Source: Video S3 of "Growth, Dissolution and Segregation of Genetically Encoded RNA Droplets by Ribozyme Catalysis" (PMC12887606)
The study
The authors make cell-free droplets from four-arm RNA nanostars, transcribed from a DNA template and held together by kissing loops at the arm ends. They build ribozyme target sites into the nanostar sequence and test how trans-acting ribozymes affect the droplets. Single droplets are trapped in hydrogel cages, photopolymerised around them, with side inlets so that reagents can be flushed in.

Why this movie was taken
It tests the hairpin ribozyme (HPRz) on droplets whose nanostars carry its cleavage site (DrA HPRz). Already transcribed HPRz is added at t = 0. Red is malachite green dye bound to the malachite green aptamer in the nanostars (excitation 640 nm), so it marks droplet RNA; the ribozyme is not described as labelled here. Single panel, confocal fluorescence overlaid on brightfield (grey). The rectangular frame is the cage; droplets also lie outside it. One frame every 15 min for 16 h; clock at top left (h:min:s). Scale bar 50 µm.

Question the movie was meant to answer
What happens, if anything, to the size, shape, internal appearance and red signal of the caged droplet after the ribozyme is added, and over what time?

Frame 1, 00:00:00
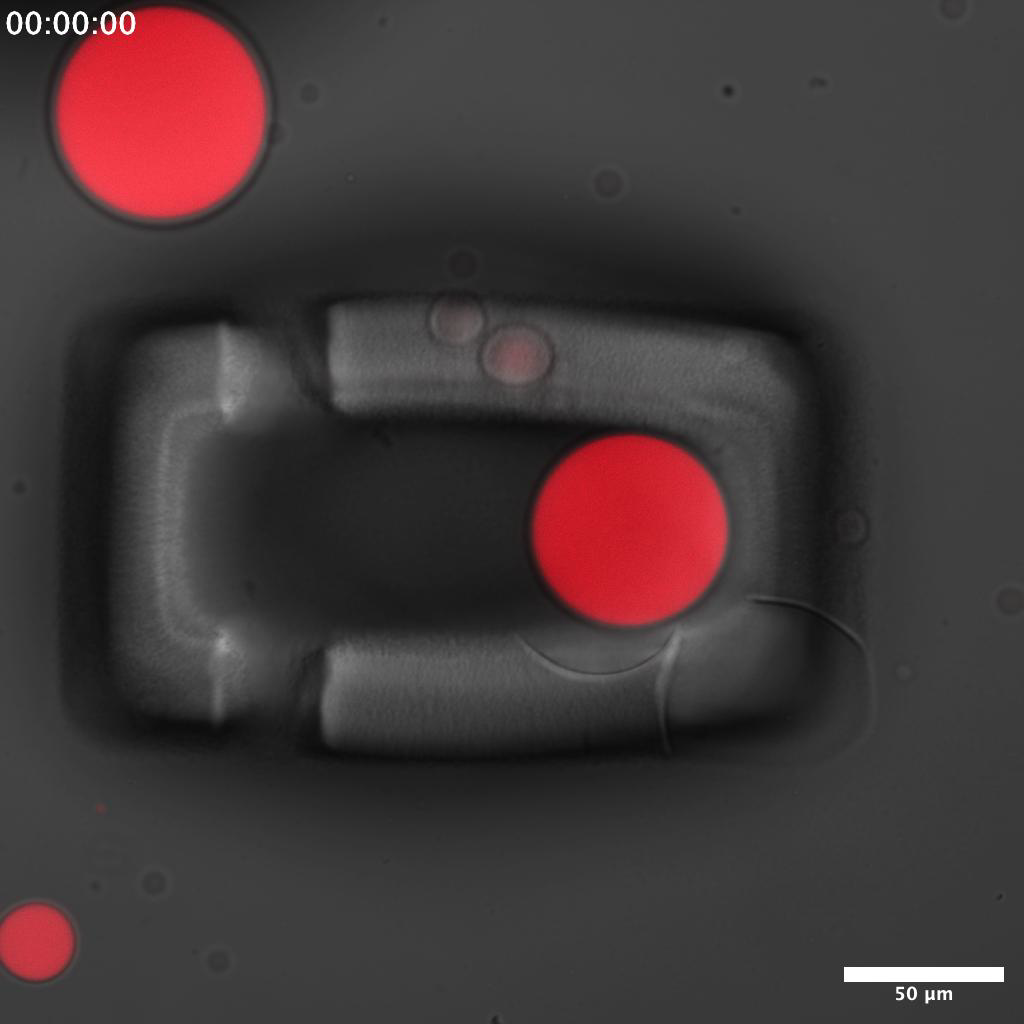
The caged droplet is a dense liquid phase of four-arm RNA nanostars, with no membrane around it. Kissing loops at the arm tips base-pair with those on neighbouring nanostars, and because each star offers four such contacts, the RNAs form a network that separates from the dilute solution. The bonds can break and re-form, so the network can flow. Malachite green bound to the aptamer reports where folded nanostar RNA is concentrated.

The hairpin ribozyme, added at this moment, should reach the droplet through the cage's side inlets, pair with its target site in the nanostar and cut the backbone there. Cuts that separate arms from the star would lower its valence and weaken the network. However, the hairpin ribozyme can also rejoin its products, and the ribozyme must first penetrate a dense RNA phase, so neither speed nor extent is certain.

For now the network looks intact. The caged droplet, about 60 µm across, is round and smooth-edged, as expected of a liquid relaxed by surface tension, and its aptamer signal is nearly even, with no visible cavities. The two bright droplets outside look the same. They are useful comparisons but not ribozyme-free controls, since the ribozyme probably reaches them too.

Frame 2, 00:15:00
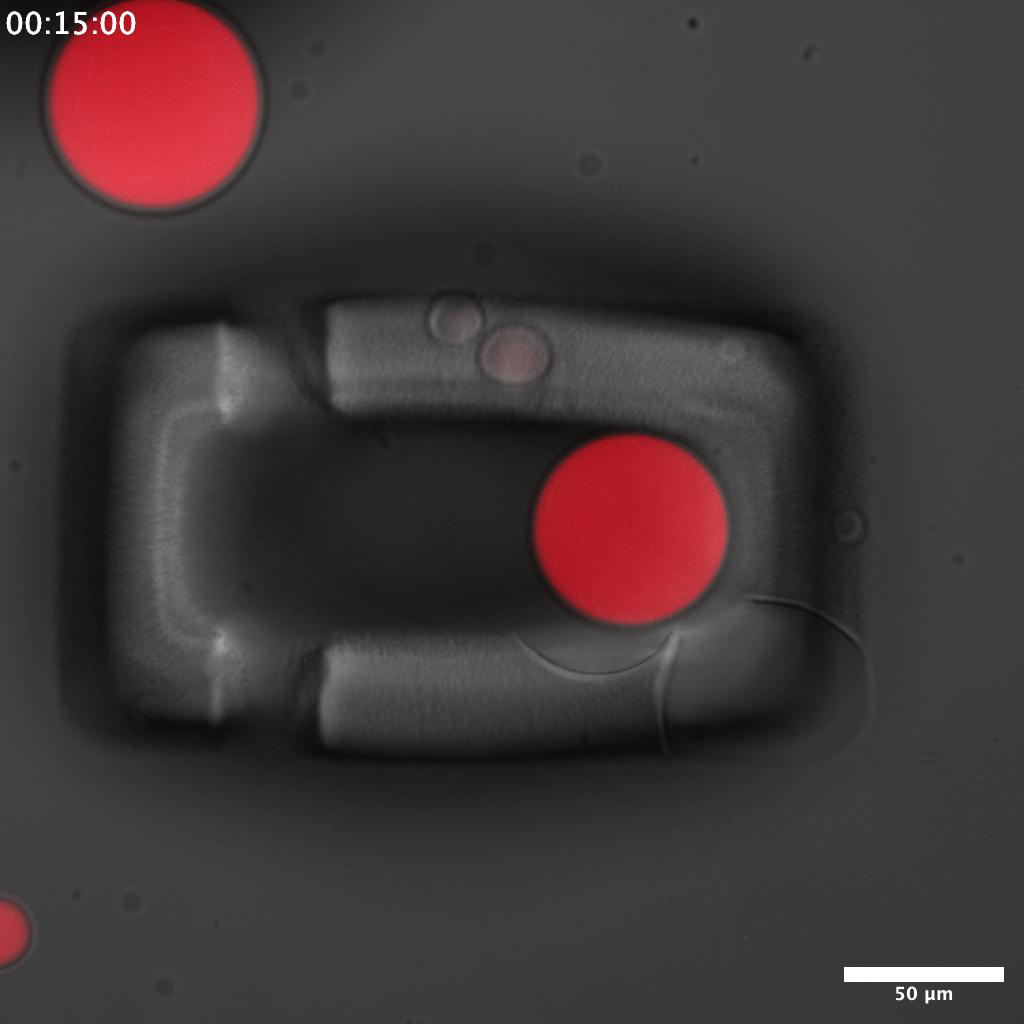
The droplet's RNA network is still holding as a whole 15 minutes after the ribozyme was added. The caged droplet stays round, smooth-edged and free of visible cavities, and its diameter is the same to within about 1–2%. Either few nanostars have been cut so far, or cutting has begun but the remaining kissing loops still connect enough stars to keep the phase together. A multivalent network can lose some bonds before it visibly fails.

The aptamer signal is slightly weaker in the caged droplet and also in the large free one. This could be an early loss of folded, dye-binding RNA, but bleaching or malachite green re-equilibrating after the addition would also dim both, and a single interval cannot separate these.

The free droplets have drifted while the caged one has barely moved, so the cage is keeping the same droplet in view for comparison over time.

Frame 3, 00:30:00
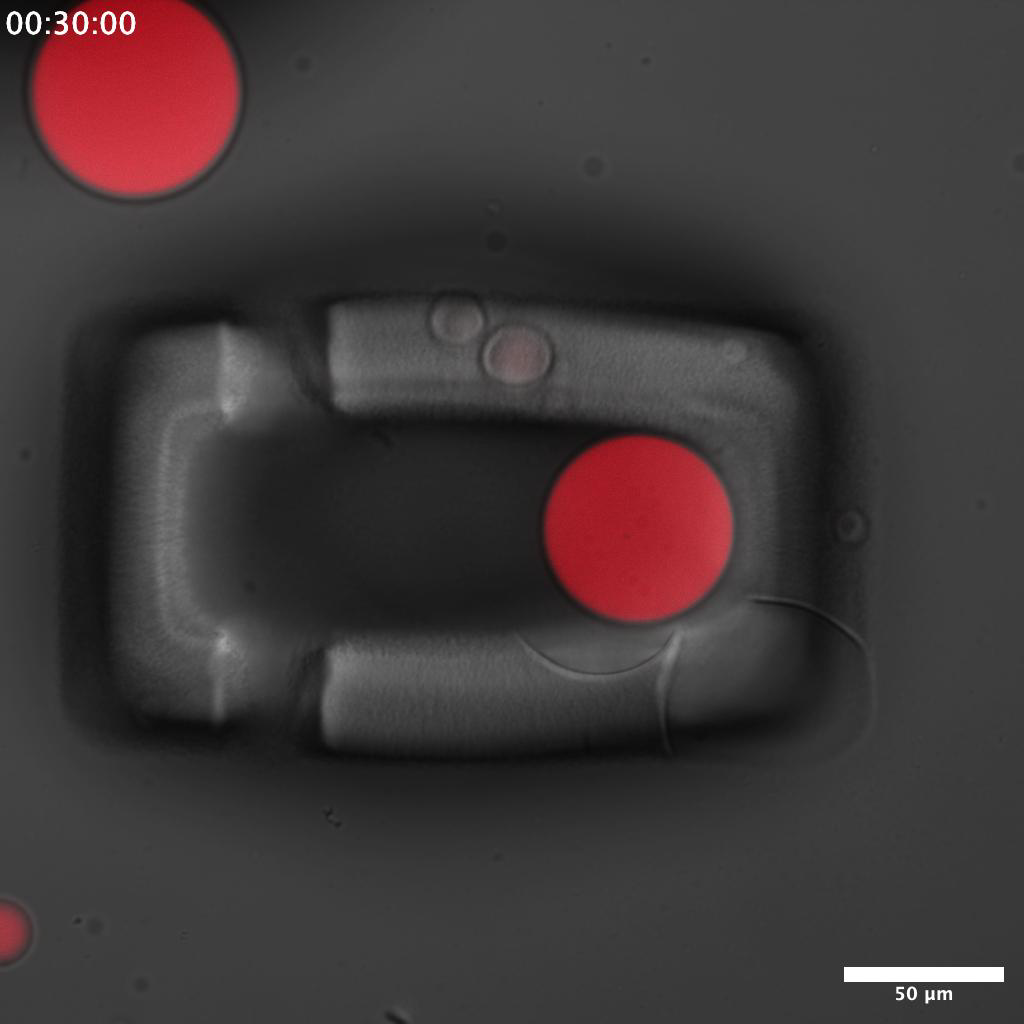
The nanostar phase may be starting to lose material, although its network still behaves as a connected liquid. The caged droplet stays round and smooth-edged, but its diameter is about 2% smaller than at 15 minutes, roughly 6–7% by volume if it is a sphere. The large free droplet shrinks by a similar or slightly smaller fraction. Cutting arms off nanostars would probably do this: poorly connected fragments could escape into the surrounding solution while the remaining stars re-form kissing loops and surface tension keeps the outline round. A small focus shift could also shrink both outlines, so the trend needs to continue.

The aptamer signal dims again in both droplets. Simple compaction by water loss should concentrate the RNA and brighten it, so this fits RNA loss better, though bleaching or dye loss remains possible.

A few faint darker specks appear in the caged droplet, too weak to call cavities. Any cleavage so far has not broken the phase apart.

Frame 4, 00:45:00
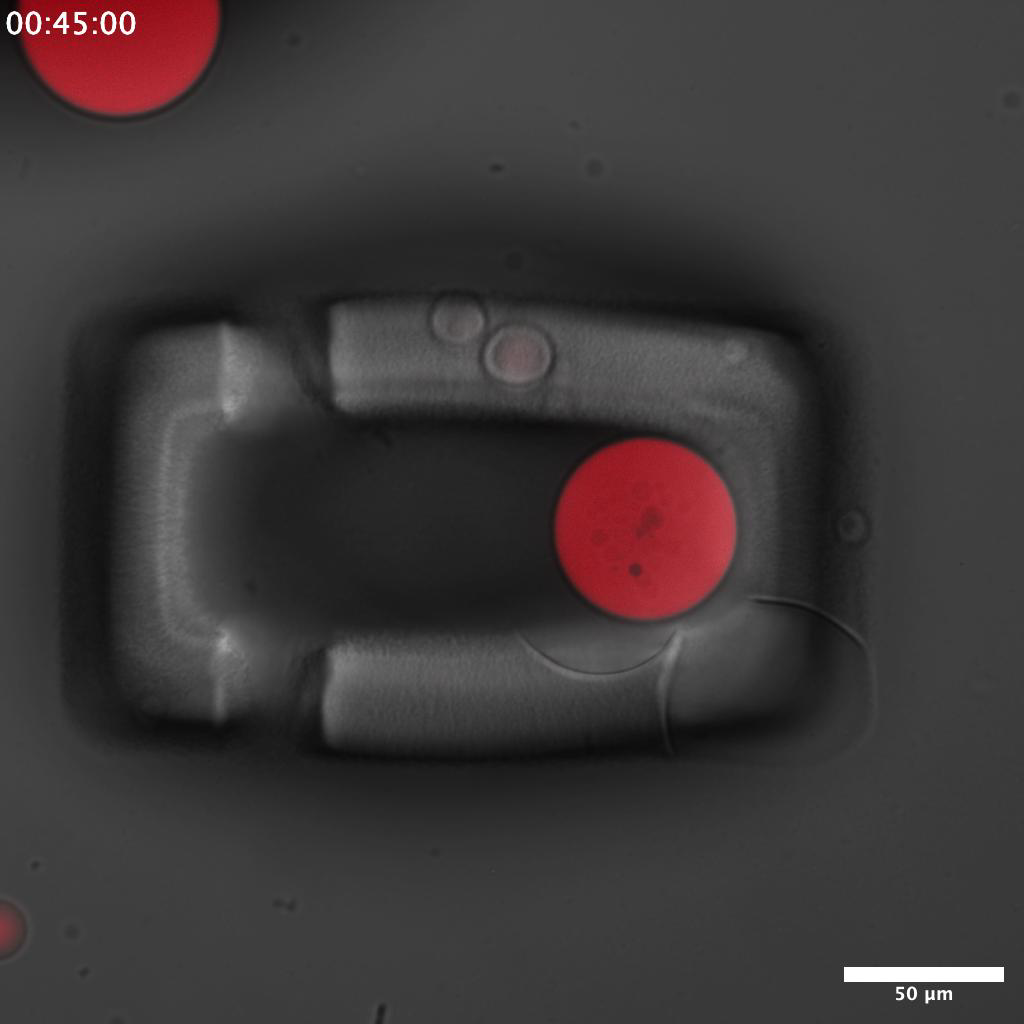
The nanostar network is now failing locally inside while it loses material at its surface. Several dark, rounded cavities up to about 4 µm across have opened in the caged droplet, mostly toward its centre, so the faint specks at 30 minutes were probably their first traces. The low aptamer signal there means little dye-binding RNA. Most likely, ribozyme that has entered the droplet cuts nanostars throughout. Near the surface the fragments can diffuse out, but deeper in they accumulate, and dilute, fragment-rich liquid separates from the dense phase as droplets within it. Some cavities touch, as if merging, though the faint ones may lie out of focus.

The diameter falls a further 3% or so, to about 56 µm (roughly 10% of the volume if spherical), strengthening the case for real RNA loss. The outline stays round, so the remaining network still flows. The large free droplet also shrinks and dims, but its visible part shows no cavities.

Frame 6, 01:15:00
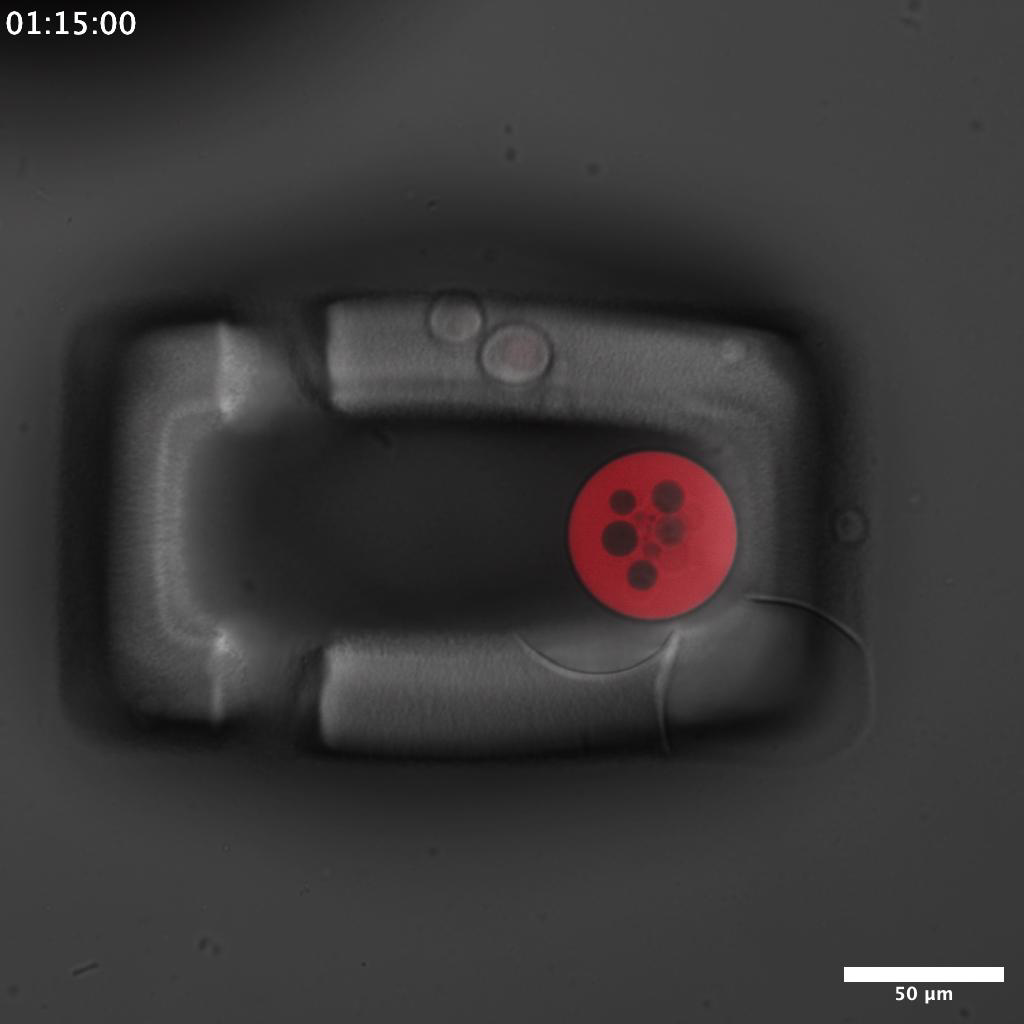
The cut RNA is now collecting into a few large pools of dilute liquid while the surrounding nanostar network stays connected. The caged droplet holds about five round, sharp-edged cavities, the largest about 11 µm across, against 4 µm at 45 minutes. Most of that growth came in the first 15 minutes. Vacuoles in enzyme-cut DNA nanostar droplets grow because trapped fragments draw in water osmotically (PMC10275875), and the same probably happens here, helped by fusion with smaller cavities, although no fusion is caught directly. Their round walls show that the network still flows under surface tension.

A cavity-free layer of dense RNA remains under the surface, supporting the idea that fragments escape there but are trapped deeper in. The dense phase itself is dimming too: its aptamer signal is about 10% lower than at 45 minutes and more than a third below the start. That could mean fewer folded stars per volume, dye loss or bleaching. None of these, acting evenly, would open cavities, so RNA is also being lost locally.

The droplet shrinks to about 52 µm (roughly 20% less enclosed volume), and its RNA loss is larger because cavities fill part of that. The large free droplet drifts out of view, ending that comparison.

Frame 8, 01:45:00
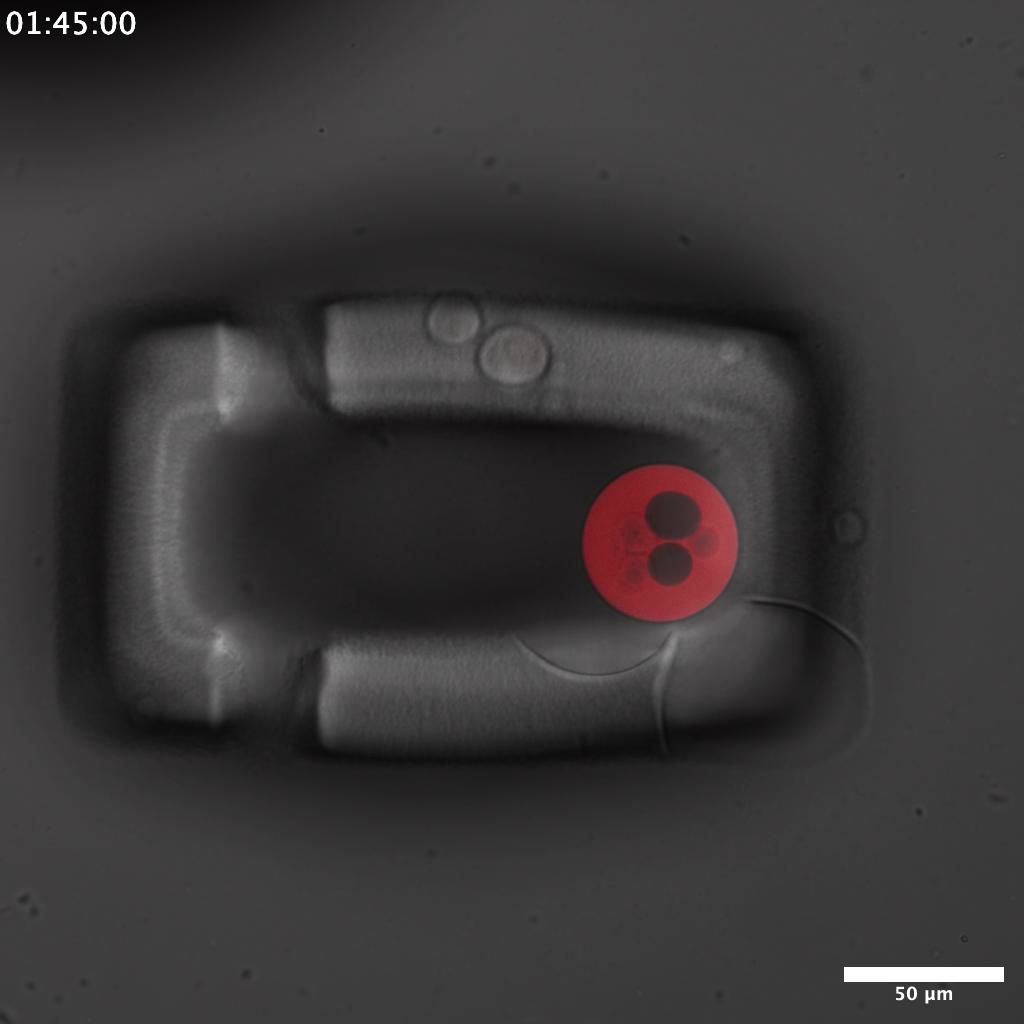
The dilute pools are coarsening, probably by fusing, while the nanostar phase keeps losing RNA. The five or so similar cavities change little in size up to 01:30. By 01:45 two dominate, about 17 by 15 µm and 13–14 µm across, with only faint ones beside them, probably out of focus. A jump this large in one interval fits several pools merging better than fragments slowly feeding each one, although some cavities may simply have moved out of the focal plane. Merging lowers the area of costly interface. The larger cavity is slightly oval, so it may still be relaxing after a fusion, or be flattened against its neighbour. Only a thin film of dense RNA separates the two, and it must drain before they can join.

The cavities are nearly as dark as the surrounding solution, so they hold little dye-binding RNA. The droplet shrinks steadily to about 49 µm (roughly 22% less enclosed volume since 01:15), yet stays round: the remaining network still connects and flows. Its slightly weaker aptamer signal could reflect RNA loss or bleaching.

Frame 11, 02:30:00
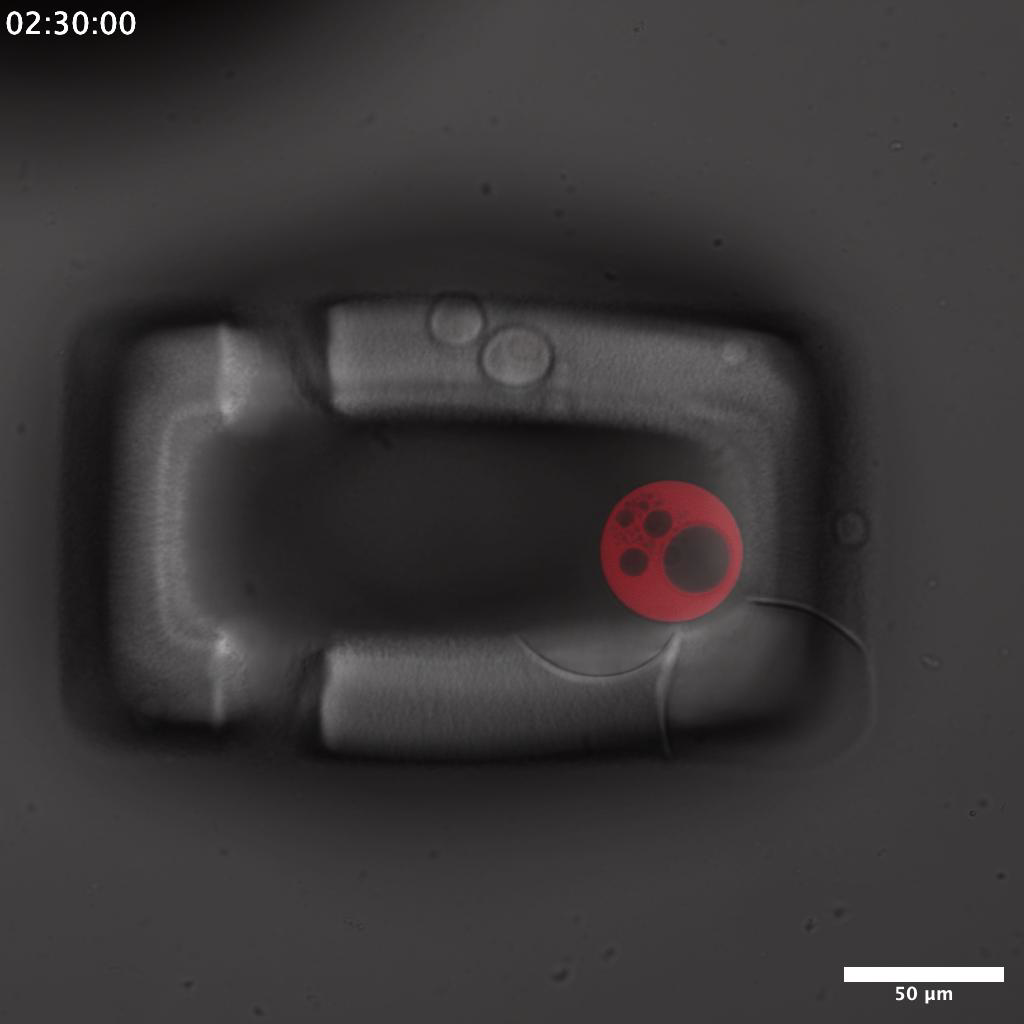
The two large fragment-rich pools have fused, and new ones are forming in dense RNA away from them. By 02:00 the film between the pair is gone. A single cavity about 18 by 20 µm, stretched along their former axis, takes their place, close to the size expected if their volumes simply added. It rounds up to about 21 µm, supporting the coarsening-by-fusion reading, then barely grows.

On the opposite side, specks at 02:00 become cavities of a few micrometres by 02:15. By 02:30 two reach 8–9 µm, beside a crowd of smaller ones. Cleavage is probably continuing: fragments near the large pool can drain into it, while those farther away build up until dilute liquid separates again. Some may instead have moved into focus.

The droplet shrinks to about 44 µm (roughly 25% less enclosed volume). Its dense-phase aptamer signal falls another 15% or so, to about half the starting level, so the remaining liquid may be losing folded, dye-binding stars as well as volume, though bleaching or dye loss could contribute. The large cavity now lies only about 4 µm from the surface, but that wall is intact.

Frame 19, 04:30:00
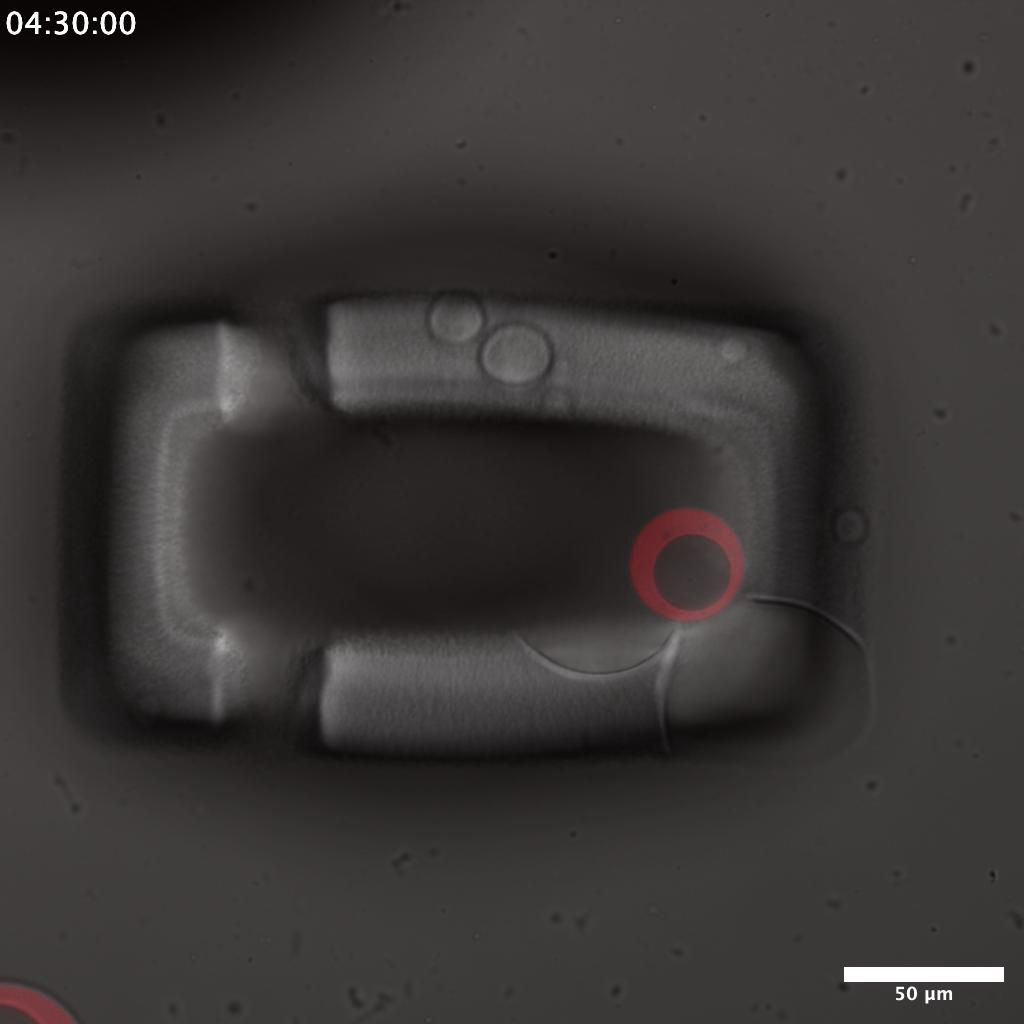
The droplet has turned into a hollow shell: its fragment-rich pools have fused into one while the nanostar phase keeps losing RNA. The small cavities enlarge and gather, and by 03:15 a merged group joins the large cavity through an open neck. This figure-eight is the first fusion caught under way. It becomes oval by 03:30 and nearly round by 03:45, so the remaining network still flows, though slowly.

The cavity reaches about 23–24 µm inside a 36 µm droplet. If both are spheres cut near their middles, the dense phase has lost over half its volume since 02:30. Its aptamer signal also falls by about a quarter, so shrinkage accounts for most of the loss seen here, while fewer folded stars, dye loss or bleaching dim what remains.

Only faint specks remain in the shell. Fragments now have at most about 9 µm to travel across it, so they probably escape before new pools form, although slower cleavage could also explain this. The thinnest wall, about 3 µm, holds, and from 03:45 the pool moves steadily toward the droplet's center.

A free droplet entering view also has a dark interior, so hollowing does not require the cage.

